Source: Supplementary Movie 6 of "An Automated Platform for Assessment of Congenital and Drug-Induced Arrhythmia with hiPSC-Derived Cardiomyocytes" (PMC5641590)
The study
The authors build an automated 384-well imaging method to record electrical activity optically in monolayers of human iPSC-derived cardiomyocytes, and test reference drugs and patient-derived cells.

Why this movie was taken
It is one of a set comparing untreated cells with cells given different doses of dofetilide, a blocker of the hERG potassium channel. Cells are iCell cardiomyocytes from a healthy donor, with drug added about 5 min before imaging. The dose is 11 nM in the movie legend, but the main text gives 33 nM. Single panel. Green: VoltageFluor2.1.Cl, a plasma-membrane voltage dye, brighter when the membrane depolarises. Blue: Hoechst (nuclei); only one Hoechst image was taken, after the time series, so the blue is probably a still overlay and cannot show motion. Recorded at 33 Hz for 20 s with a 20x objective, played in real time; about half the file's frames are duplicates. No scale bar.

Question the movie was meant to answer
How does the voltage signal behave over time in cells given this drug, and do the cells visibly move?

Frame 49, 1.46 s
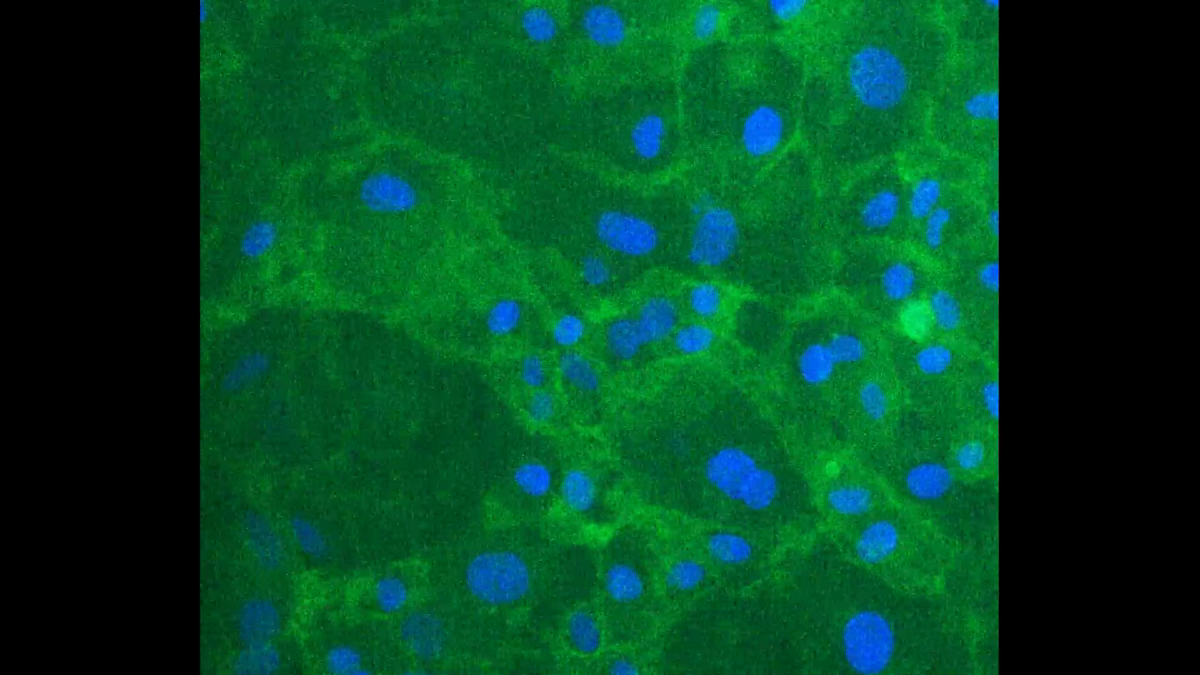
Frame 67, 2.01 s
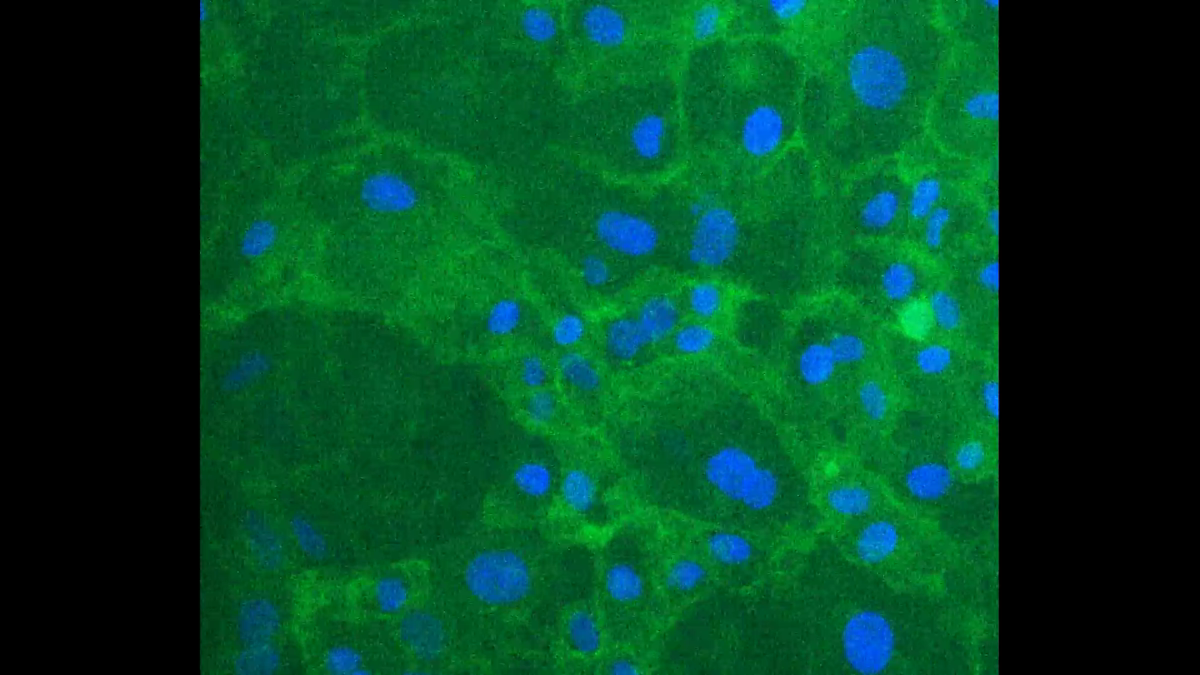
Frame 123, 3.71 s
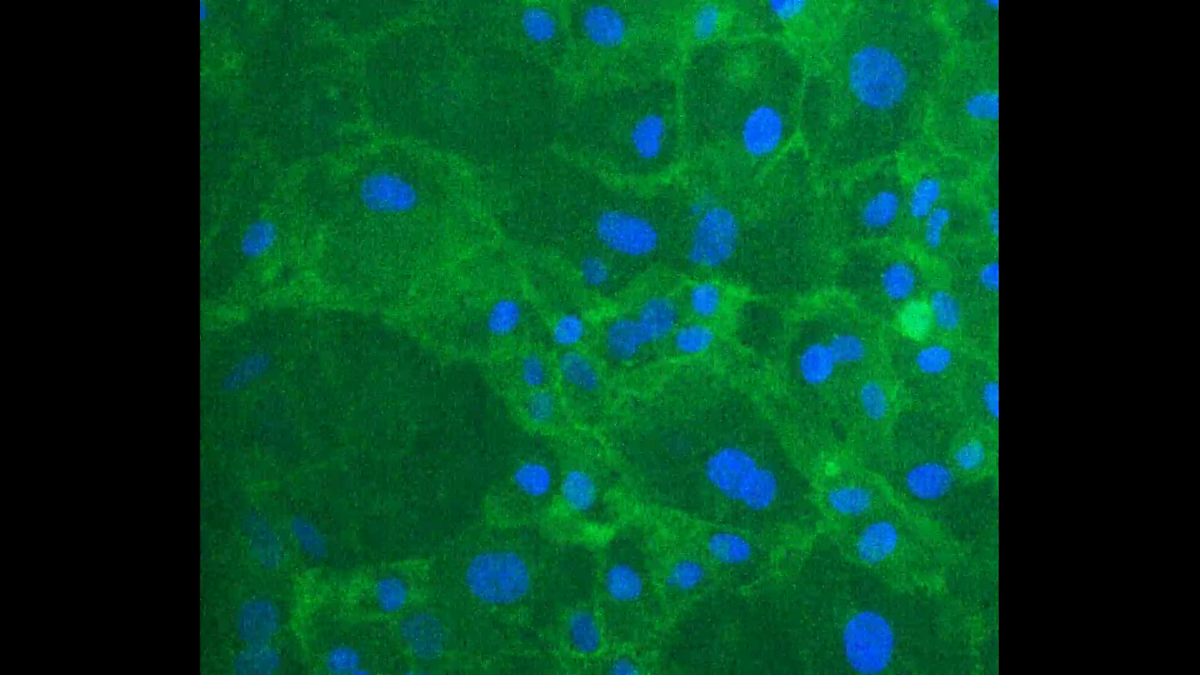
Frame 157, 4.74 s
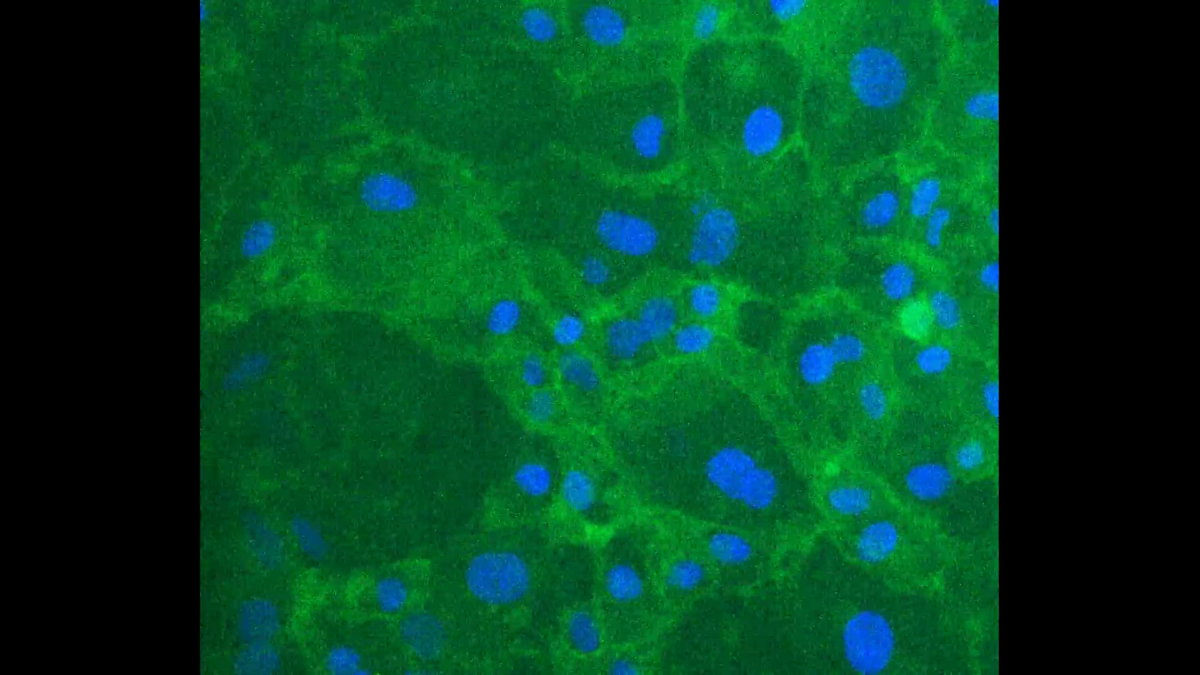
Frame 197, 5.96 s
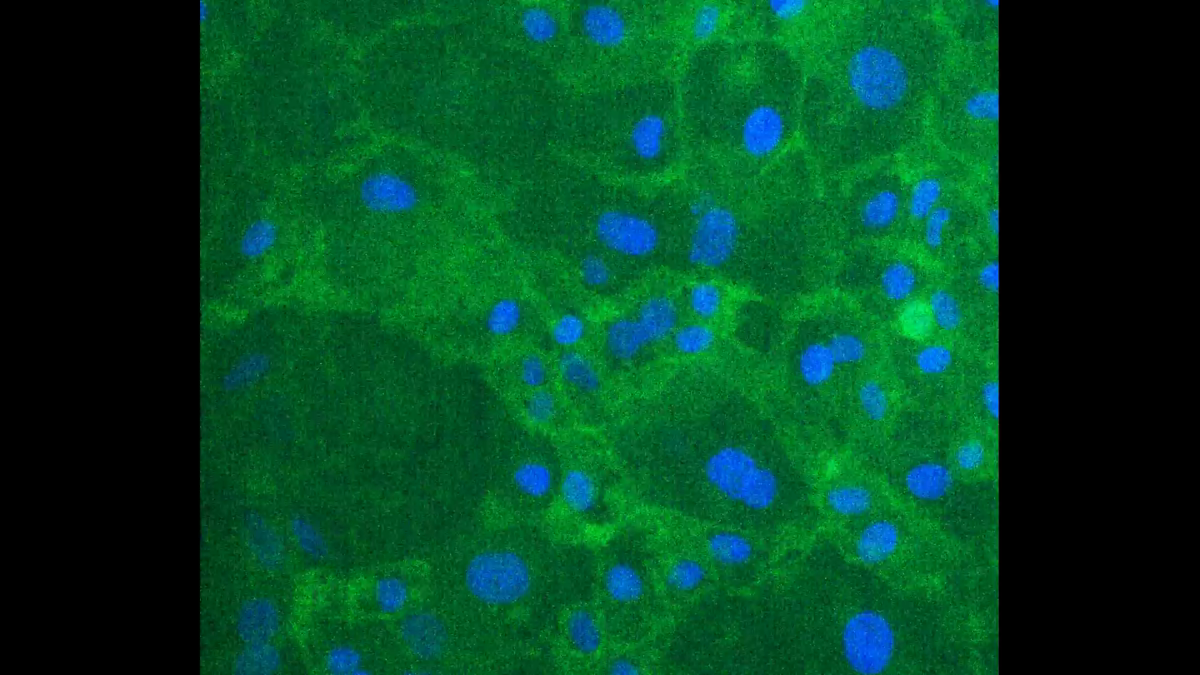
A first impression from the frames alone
The size of the first secondary peak seems to decide whether a second follows. Where the notes give sizes, beats with a large first secondary peak stopped after one (8.81 s nearly 3%, 11.91 s almost 4%, 15.81 s about 3%). Beats with a small one went on to a second (2.25 s about 2%, 6.75 s about 1.5%, 4.44, 13.68 and 17.45 s described as small). Inference: a large re-depolarisation may inactivate enough calcium current, or recruit enough slow outward current such as IKs, to finish repolarisation, while a small one leaves the membrane in the unstable range. The final beat makes a prediction: its first peak is under 1%, so a second should follow just after the recording ends. The sample is small, and the height at 10.40 s was not given.

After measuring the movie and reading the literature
Heart-cell after-beats: fewer when larger, foretold by pause
In one 20-second film of drug-treated human heart cells, all four beats with a large first after-beat stopped there and all five with a small one had a second, but the rest before each beat already foretold which it would be.

Untested first: nothing here was perturbed, so no cause is shown, and the size rule did not repeat in any other movie. At 3.7 nM (Video 5) secondaries of 5.3 and 7.5% were followed by another, against the rule. Videos 4, 7 and 8 have no comparable complexes.

Heart cells with blocked hERG current can fail to finish a beat and re-depolarise. In this film of a human stem-cell-derived sheet under dofetilide, main beats carry one or two secondary peaks in irregular order. The first reader proposed that the first secondary's size decides which.

Within this film the relation is real. The first secondary rose 1.01-1.66% in all five beats that had a second and 2.21-3.12% in all four that did not: nine of nine, one-sided chance 1/126. The 10.4 s beat, named as the possible refutation, fits. The split survived every one of 1000 resamplings of the field and 16 of 20 tiles; interleaved halves agree to 0.04% and movement is at most 0.2 px. The final prediction cannot be tested, as recording stops.

'Decides' is not shown. The preceding rest also splits nine of nine beats, before any secondary exists, and first-secondary size follows the main beat's size (rho -0.96), even inside each class (p 0.004). After a longer rest comes a small first secondary and then a larger one, in five of five; after a shorter rest, one large one. But the rest margin is under one sampled frame, and main-beat size alone separates poorly under resampling (58%). In the printed trace, first-secondary size separates the classes better than main-beat size. So the state before the beat is the likelier origin, and the first peak may still take part.

Models already predict fewer but larger early afterdepolarisations after a shorter diastolic interval, with the last the largest (PMC6283611). What is left as new is a beat-by-beat example in one human sheet. Calcium-current inactivation or IKs recruitment was not measured.

The source paper calls these rapid subthreshold action potentials and plots a similar train in Fig 3A. Supplementary Fig 3 shows the same kind of train with E-4031 on another imager, so the irregular regime is not peculiar to this well; the size relation there is unmeasured.

The most novel reading left open is that each peak nearly sets the next, through a map with a steep falling limb (slope -1.56). Twenty-six peaks in one field cannot establish it. Longer recordings, replicate wells and imposed pauses would.

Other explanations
1. The first peak itself decides, by inactivating calcium current or recruiting IKs (first reader). For: widest relative gap (1.66 to 2.21%), robust to bootstrap, better than primary rise in tiles and in Fig 3A. Against: the pause foretells it earlier; Video 5 has large secondaries that do not terminate; no current measured. About 20%; can act together with the best explanation.
2. Chance or selection of one good predictor among several on 9 beats. Against: p 1/126 for the relation named in advance; similar ordering by eye in Fig 3A. The pause result was found afterwards, among nine measures tried. About 7%.
3. Image artefact (bleaching, keyframes, motion, noise). Against: half-fields agree to 0.04%, shift at most 0.2 px, linear drift removed. Under 3%.
4. Partial or out-of-phase recruitment sets mean height. For: tile signals differ in strength. Against: the same sequence appears across tiles. Fast waves are unresolved at 0.06 s. About 10%.
5. Definition: a large peak tends to be followed by a deeper dip, and a rise from a deep dip is named primary, so part of the rule may be built in. Not excluded; adds to any of the above.

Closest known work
Nearest: PMC6283611 (opened, passages). In models, EAD amplitude is negatively related to take-off potential, reaches its maximum at the last EAD, and a shorter diastolic interval, like more IK, gives fewer but larger EADs. Same: fewer-but-larger, dependence on pause, largest last. Left as new: only a beat-by-beat example in one spontaneously beating human iPSC sheet under dofetilide.
PMC5379775 (opened, passages): chaotic EADs, including an unpaced model; says the APD-v-diastolic-interval map is not single-valued there. Differs: model, duration rather than peak rise.
PMC4792449 (opened, passages): EADs of growing amplitude are the most widely observed pattern; model.
PMC6312222 (opened, passages): EADs as mixed-mode oscillations (one large, several small); model.
PMC8191176 (abstract only): phase-3 EADs as large as action potentials.

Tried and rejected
Motion, bleaching, keyframes and noise as causes (rejected). Strict alternation of beat types: order is D D D S S S D S D. Previous last-secondary rise as predictor of the next primary: rho 0.47, p 0.17. Primary rise as a clean classifier: dropped after bootstrap (58%) and tiles (8 of 20). A universal size threshold: dropped (no margin; Video 5 disobeys). A map in Video 7: not established. A check is superseded by a check (first and last peaks mishandled).

